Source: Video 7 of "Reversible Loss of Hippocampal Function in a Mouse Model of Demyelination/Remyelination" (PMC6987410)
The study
The authors feed mice cuprizone, a copper chelator used to model demyelination, then return them to normal diet. They record hippocampal neurons repeatedly in the same living mice through an implanted window, and use brain slices for electrophysiology.

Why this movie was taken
It is one of a series from mouse 1 (male, Thy1-jRGECO1a line 8.31), here CA1 on day 100 after cuprizone began. The diet was stopped on day 53, so the mouse had been on normal food for 47 days. It is spontaneous activity under light anaesthesia (isoflurane, chlorprothixene). Single greyscale two-photon view (1100 nm excitation). jRGECO1a is a red calcium indicator, brighter when calcium rises with firing; its signal is mainly in the cytosol and much weaker in the nucleus, so cell bodies appear as rings. The printed clock runs from 0.20 to 199.73 s. No scale bar is visible.

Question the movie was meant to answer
What spontaneous calcium activity do CA1 neurons show at this time point?

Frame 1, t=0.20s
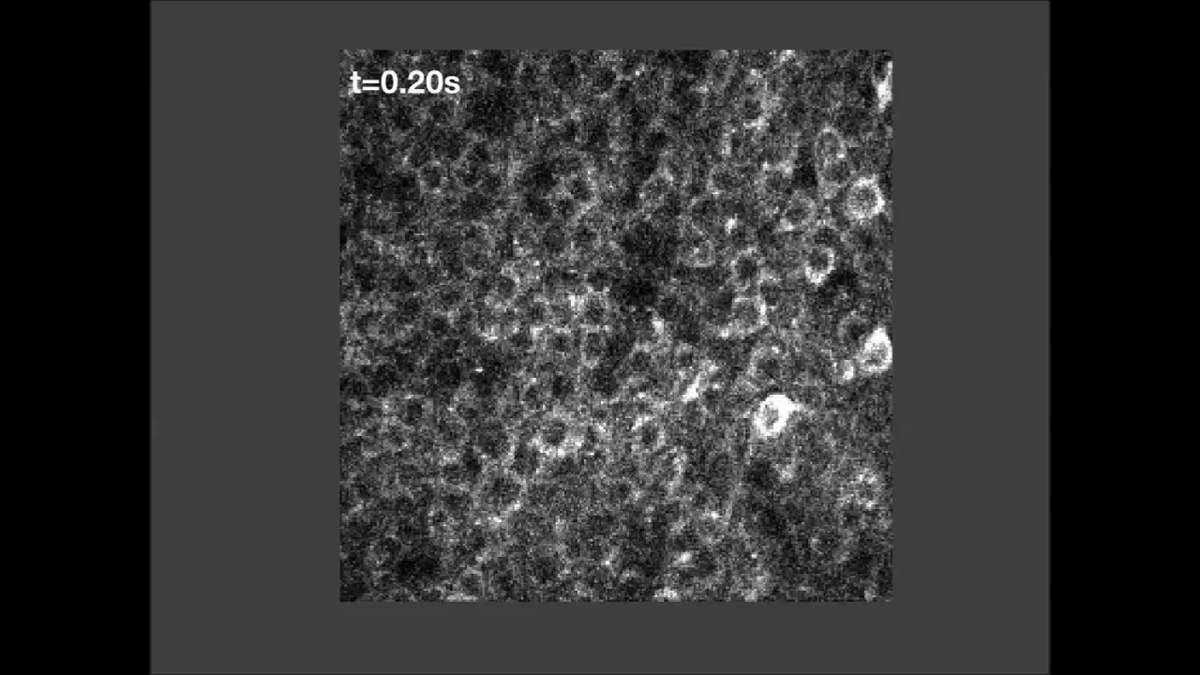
Most CA1 pyramidal neurons are probably near baseline calcium here, while a few stand out: the cells lie packed side by side, most with a dim cytosolic ring of jRGECO1a around a dark nucleus. These neurons integrate excitation from CA3 and entorhinal cortex, while local interneurons restrain them, and their output leaves along axons that are partly myelinated. Each action potential opens voltage-gated calcium channels. The calcium binds the indicator, and the soma should brighten quickly and then lose half its signal within a few tenths of a second (about 0.14 s in visual cortex of this mouse line, PMC6181368), so longer signals suggest repeated spikes.

Cuprizone kills oligodendrocytes and strips myelin. In other work, about 60% of hippocampal myelin was replaced within six weeks of stopping a 12-week cuprizone diet (PMC7923530). After 47 days of recovery, the recording asks how often these cells fire spontaneously and whether they fire singly or together, under anaesthesia that itself alters firing.

The brightest soma gives off a thin process, probably a dendrite. One frame cannot say whether the bright cells are firing, hold raised calcium persistently, or simply express more indicator; brief transients would favour firing. Their nuclei still look darker than the cytosol, so the indicator has not obviously filled them, as it can in unhealthy cells. Dark gaps between somata are probably vessels or unlabelled cells. Myelin itself is not visible.

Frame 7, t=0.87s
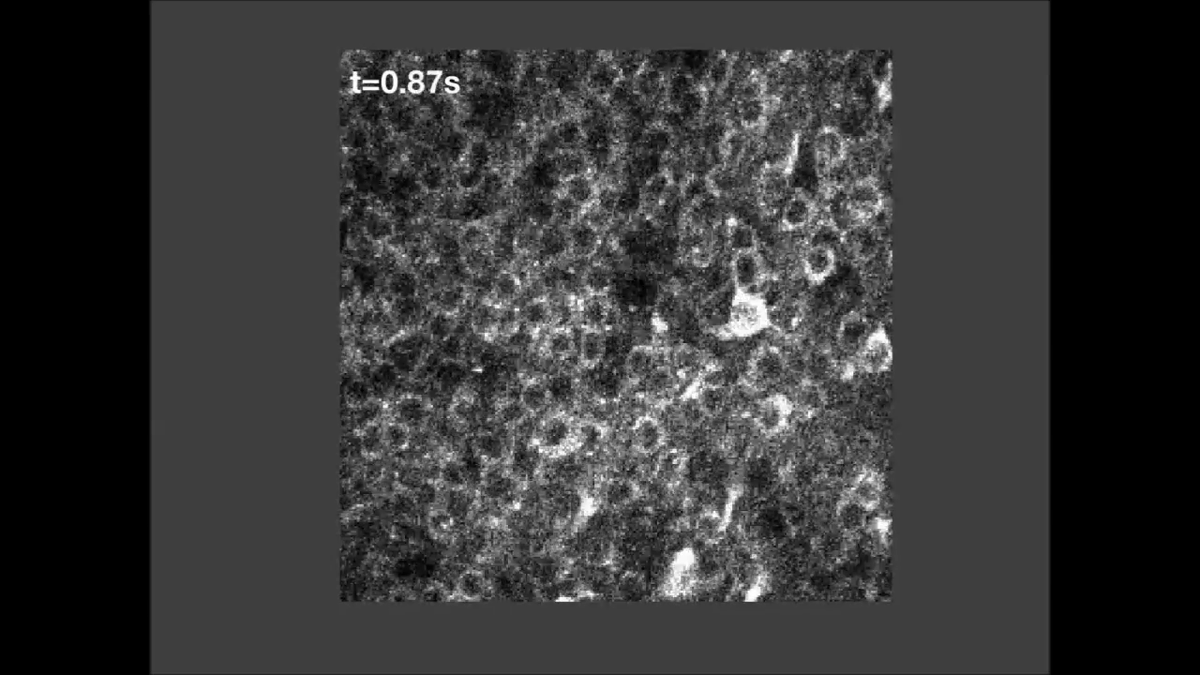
CA1 neurons are firing one after another here, rather than the whole layer together. The soma that was brightest loses about a third of its excess signal within 0.3 s and about half by 0.87 s, and the upper part of its thin process fades too. This favours the falling phase of a calcium transient over high expression. As it recovers, a nearby neuron that had been a dim ring lights up strongly between 0.47 and 0.87 s, along with the base of its processes, probably after a burst of spikes. A soma near the field margin brightens over the same period, as do several short segments that are probably dendrites.

Surrounding rings stay in place and mostly dim, so tissue movement is an unlikely cause. Pumps and exchangers are probably clearing calcium from the fading cells. The bright soma at the field edge is one of them: it has also lost about half its excess signal by 0.87 s, so it too is probably recovering from a transient. Two somata brightening at similar times do not yet show network synchrony.

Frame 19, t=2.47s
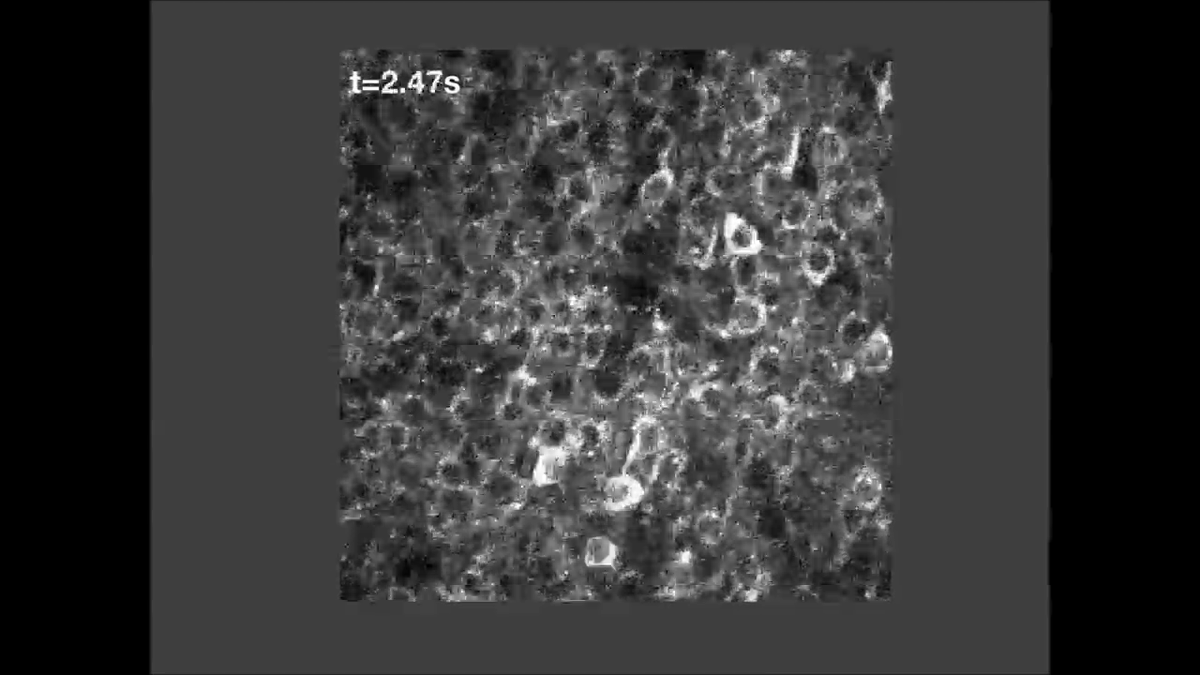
CA1 neurons keep firing in a series of brief calcium transients, and one cell fires again within about a second. The soma that was brightest at 0.20 s, half faded at 0.87 s, is fully bright again at 1.27 s and is near baseline by about 2.5 s, so it probably produced a second burst. The neuron strongly lit at 0.87 s is still bright at 1.27 s, then falls back to a modest ring by 1.67 s, as expected when spiking stops and calcium is cleared. A neighbour of the twice-active cell peaks at 1.67 s and fades in turn.

By 2.07 s three more somata have lit up, two close together and one farther off, and another joins by 2.47 s. Shared excitation or brief release from inhibition could recruit such a small group, but chance overlap is also possible; most of the layer stays dim, so this is not a population-wide event. A process beside one active soma brightens only after it. Dendritic spike propagation takes milliseconds, so that lag more likely means renewed firing or a neighbour's dendrite. The edge soma has decayed to its baseline by 1.67 to 2.07 s, which makes it another spiking cell. One ring away from the edge changes little, which favours higher expression or sustained calcium there.

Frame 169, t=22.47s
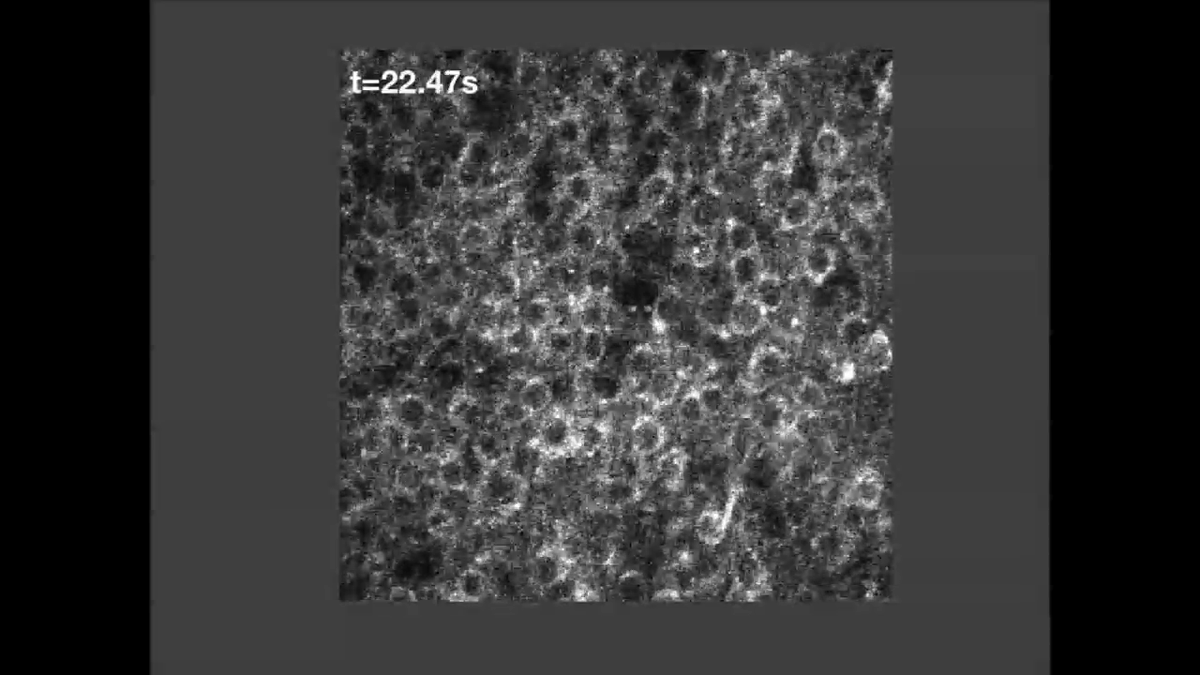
CA1 firing stays sparse, but the same neurons take part again and again. All of the somata strongly lit at 2.47 s are dim by about 4 s, so that group's calcium rise was brief. The edge soma, back at baseline by 2.07 s, flares at 2.87 s and is dim again by 5.67 s, which argues for repeated firing and against high expression alone. The soma bright from 8.9 to 9.7 s had already fired at 1.67 and 7.27 s, and the one lit at 12.47 s is the cell that was brightest at 0.20 s.

A soma with its process beside the vascular gap is the most persistent: modest at 1.3 to 2.5 s, it is strongly lit at 8.07 s, rises again near 13 and 14.1 s, and peaks once more at 15.67 s. One neuron can therefore range from a faint ring to a strong transient and burst several times within seconds, probably with varying numbers of spikes.

The layer is quietest near 4.3 and 18 s, and another soma flares at 19.7 to 20.1 s. At 22.47 s a thin process lights up beside a modestly bright ring. It was also bright at 1.27, 9.27 and 17.27 s, suggesting the same dendrite was active repeatedly. No moment in this stretch shows layer-wide synchrony.

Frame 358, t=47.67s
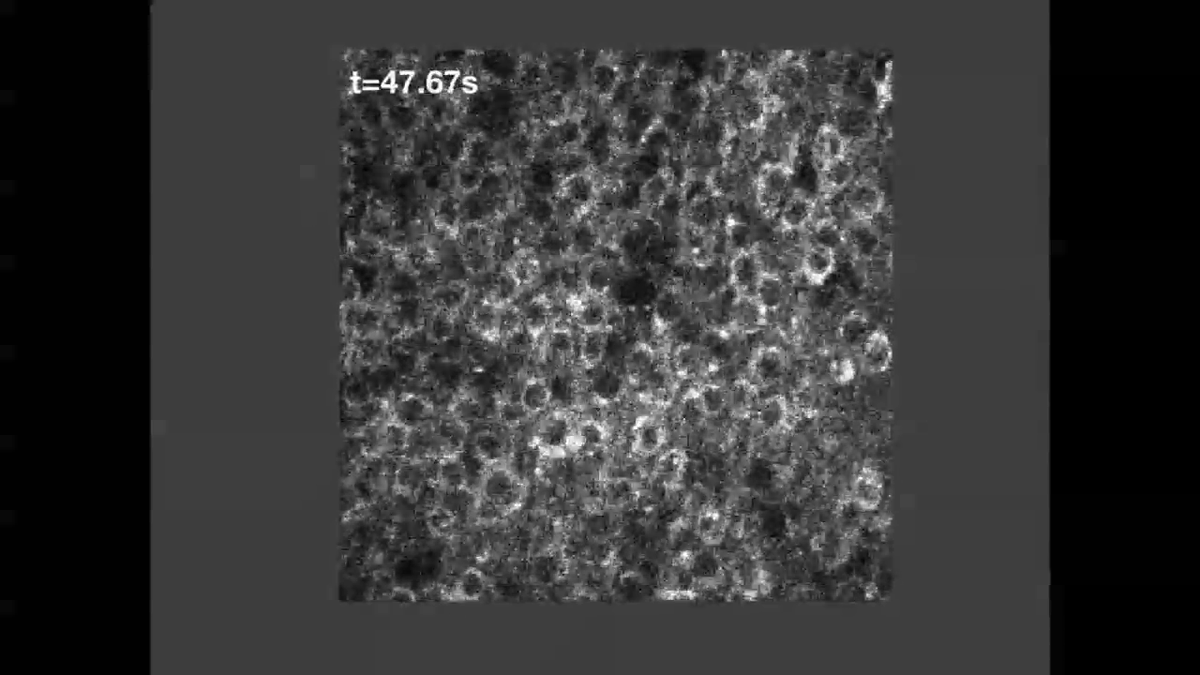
Activity in CA1 stays sparse, with small groups forming and dissolving and several neurons firing repeatedly. At 26.07 to 26.87 s five or so separated cells and processes are lit together, including one of a touching pair of rings and the soma that was brightest at the start, and most are dim by 27.67 s. One soma is nearly solid for about a second from 34.87 s, with a close neighbour lit at its onset, is at baseline by 37 s, and is again strongly lit from 42.47 to 43.67 s. Each signal outlasts a single spike's decay, so it probably fired two sustained bursts with calcium cleared between them. Its darker centre at 43.67 s argues against a permanently indicator-filled nucleus. Three other somata share 40.87 to 41.27 s.

The thin process noted at 22.47 s is bright again at 26.87 and 43.67 s, yet faint at 39.27 s when the ring-shaped soma beside it is bright. It therefore probably belongs to another neuron, perhaps one whose soma lies outside the imaged plane.

By 47.67 s few cells are lit. Co-active cells might share input, but the memberships change from one group to the next, so chance overlap is an equally good explanation.

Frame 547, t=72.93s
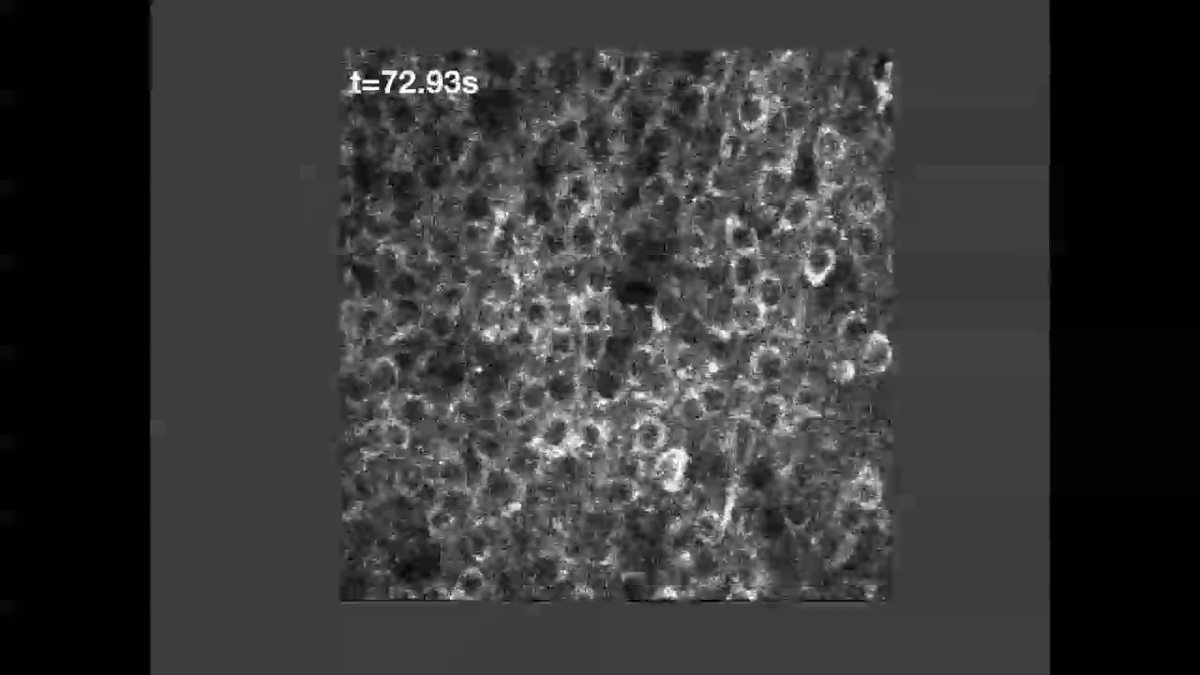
CA1 firing stays sparse and keeps moving between cells, with several brief episodes in which a handful of cells overlap. At 51.67 s two neurons near the dark, probably vascular gap are bright together: one soma is almost solid, and the other is lit along with the base of a process, probably a dendrite. Both are close to baseline within about 1.5 s. Other overlaps follow at about 54.1 s, 56.93 s and 59.7 to 60.1 s, each with different cells, while most of the layer does not join in. Shared input could link some of them, but changing membership fits chance overlap too.

One ring shows how often a single neuron can fire. Modest at 56.13 s, it is strongly lit at 59.33 s, dim a second later, at its strongest at 64.93 s, weaker at 67.33 s and strongly lit again at 72.53 to 72.93 s, so it probably burst about every 3 to 6 s. A thin process is lit for about two seconds from 64.5 s, dim by 67.3 s and bright again from 72.1 s, which suggests one dendrite was active repeatedly. A neighbouring pair of somata stays brighter than most throughout, favouring higher expression or sustained calcium.

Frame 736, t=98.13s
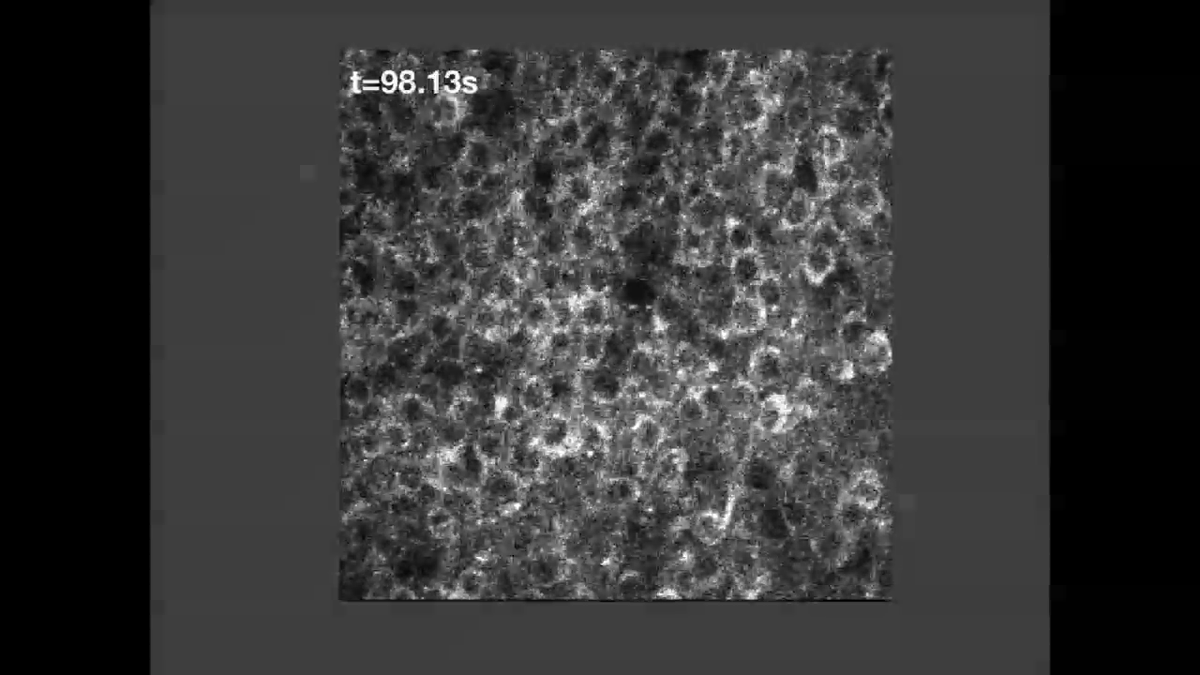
CA1 passes through several short clusters of co-activity separated by quieter seconds, and most of the layer stays out of each. Cells and processes light together near 74.5 s, 79.7 s, 87.3 to 88.1 s and 89.3 to 89.7 s. A neuron beside the vascular gap flares alone at 77.33 s, and few somata stand out near 78.5 and 82.5 s.

At 89.73 s several scattered cells and processes, probably dendrites, are bright together. This group is about as large as those at 2.5 to 2.9 s and 54.1 s, so it is not exceptional. Nearly all are dim by 90.5 s. Neighbouring frames show it is not a single step either: one gap-side soma and a distant edge soma peak at 89.33 s, others at 89.73 s. The surrounding rings hold their places, so a focus shift is unlikely. A shared excitatory volley could do this: in other work sharp-wave ripples recruit subsets of CA1 cells (PMC9640218). Chance overlap explains it equally well, and calcium imaging alone cannot identify the event.

The soma that was brightest at 0.20 s then fires strongly from 91.3 to 92.5 s with a long process below it. By 98.13 s activity is local again. The process active at 72.93 s is bright at 88.1 s, 91.7 s and again now, with dim moments between, supporting a repeatedly active dendrite.

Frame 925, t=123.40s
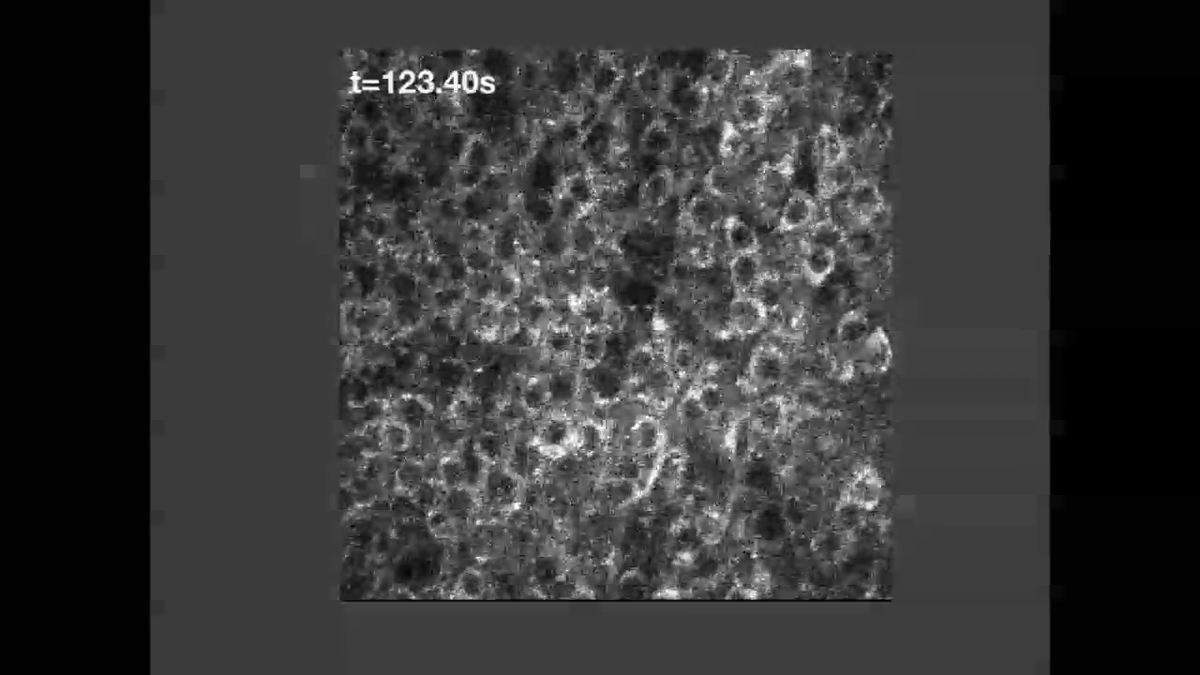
CA1 neurons keep firing in small, changing groups, and individual cells show both sustained and repeated bursts. The soma that was brightest at 0.20 s is lit continuously from 100.1 to 101.7 s, together with three or four other cells in turn, and again from 113.8 to 116.0 s with two peaks about 1.6 s apart. Its indicator should clear within a second, so it probably kept spiking. Several scattered somata and an oblique process are bright at 102.13 s and have mostly faded by 103 s.

The widest overlap of this stretch comes at 111.0 to 111.4 s, when scattered cells on both sides of the vascular gap rise modestly together. One of them, beside the gap, peaks at 111.0 s, is at baseline by 112 s and fires again, more strongly, at 118.6 s. A soma farther up is strongly lit at 115.00 s, back to baseline by 117 s, and strongly lit again at 119.00 s with a process, probably a dendrite. These are two separate bursts about 4 s apart, not one long calcium rise. Around 117 s almost nothing is lit.

By 123.40 s activity centres on a long curved process beside a modestly bright ring. They may be one cell, but the link is uncertain.

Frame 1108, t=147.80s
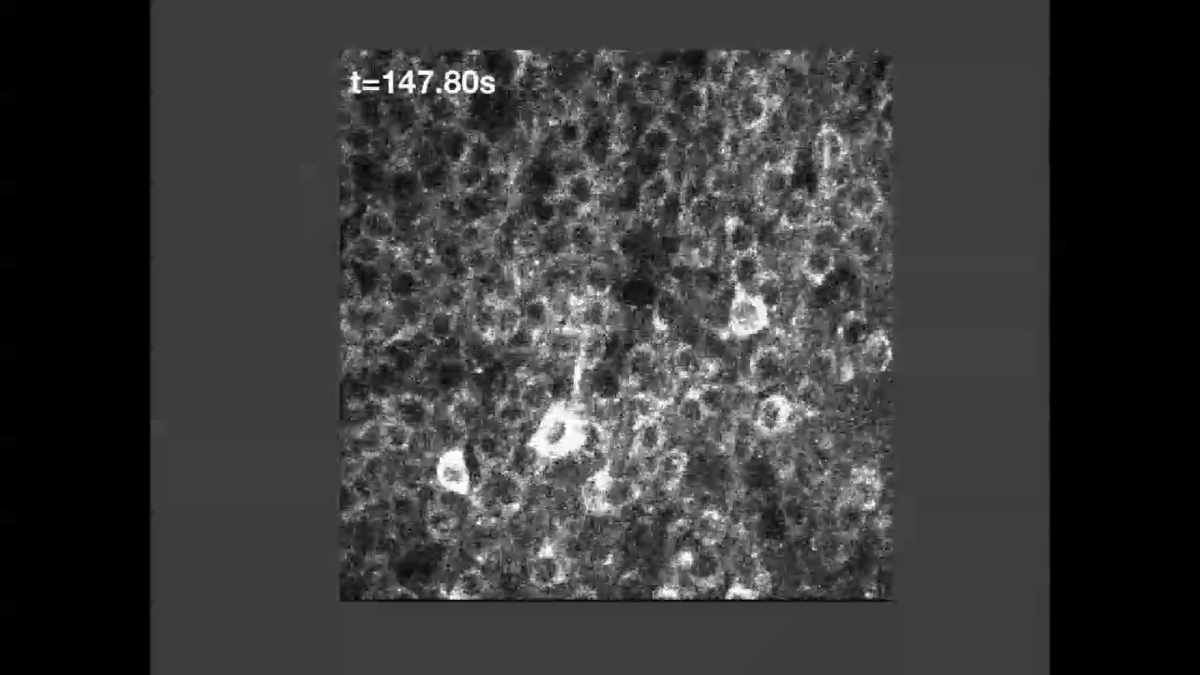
CA1 firing thins at times but never stops, and it ends this stretch with several strongly active neurons at once. The curved process from 123.40 s has faded by 124.6 s, while the ring beside it is strongly lit at 125.00 s after the process has dimmed, which weakens the idea that they are one cell. The quieter seconds around 127 and 132 s are broken by a strong flare at 128.6 s in the soma that was brightest at 0.20 s. At 133.0 to 133.4 s several separated somata light within 0.4 s of each other, two of them strongly, and at 135.0 s the large soma beside the vascular gap joins two others.

Another neuron flares almost solid at 139.4 to 139.8 s and is dim by 141 s; it is the cell that fired at 34.87, 42.9 and 64.93 s, so its filled look is a strong transient and not a permanently indicator-filled nucleus.

At 147.80 s three separated somata are bright together. The largest, a modestly bright ring through most of this interval, lights strongly with a thick process, probably its apical dendrite. Its raised resting signal, probably from higher expression, did not prevent a large response, and its nucleus stays dark. A segment along that process was also visible at 130.6 and 131.4 s without clear somatic brightening, so it may be a weaker dendritic event or a crossing neighbour. Shared input could link the three cells, but most of the layer stays dim.

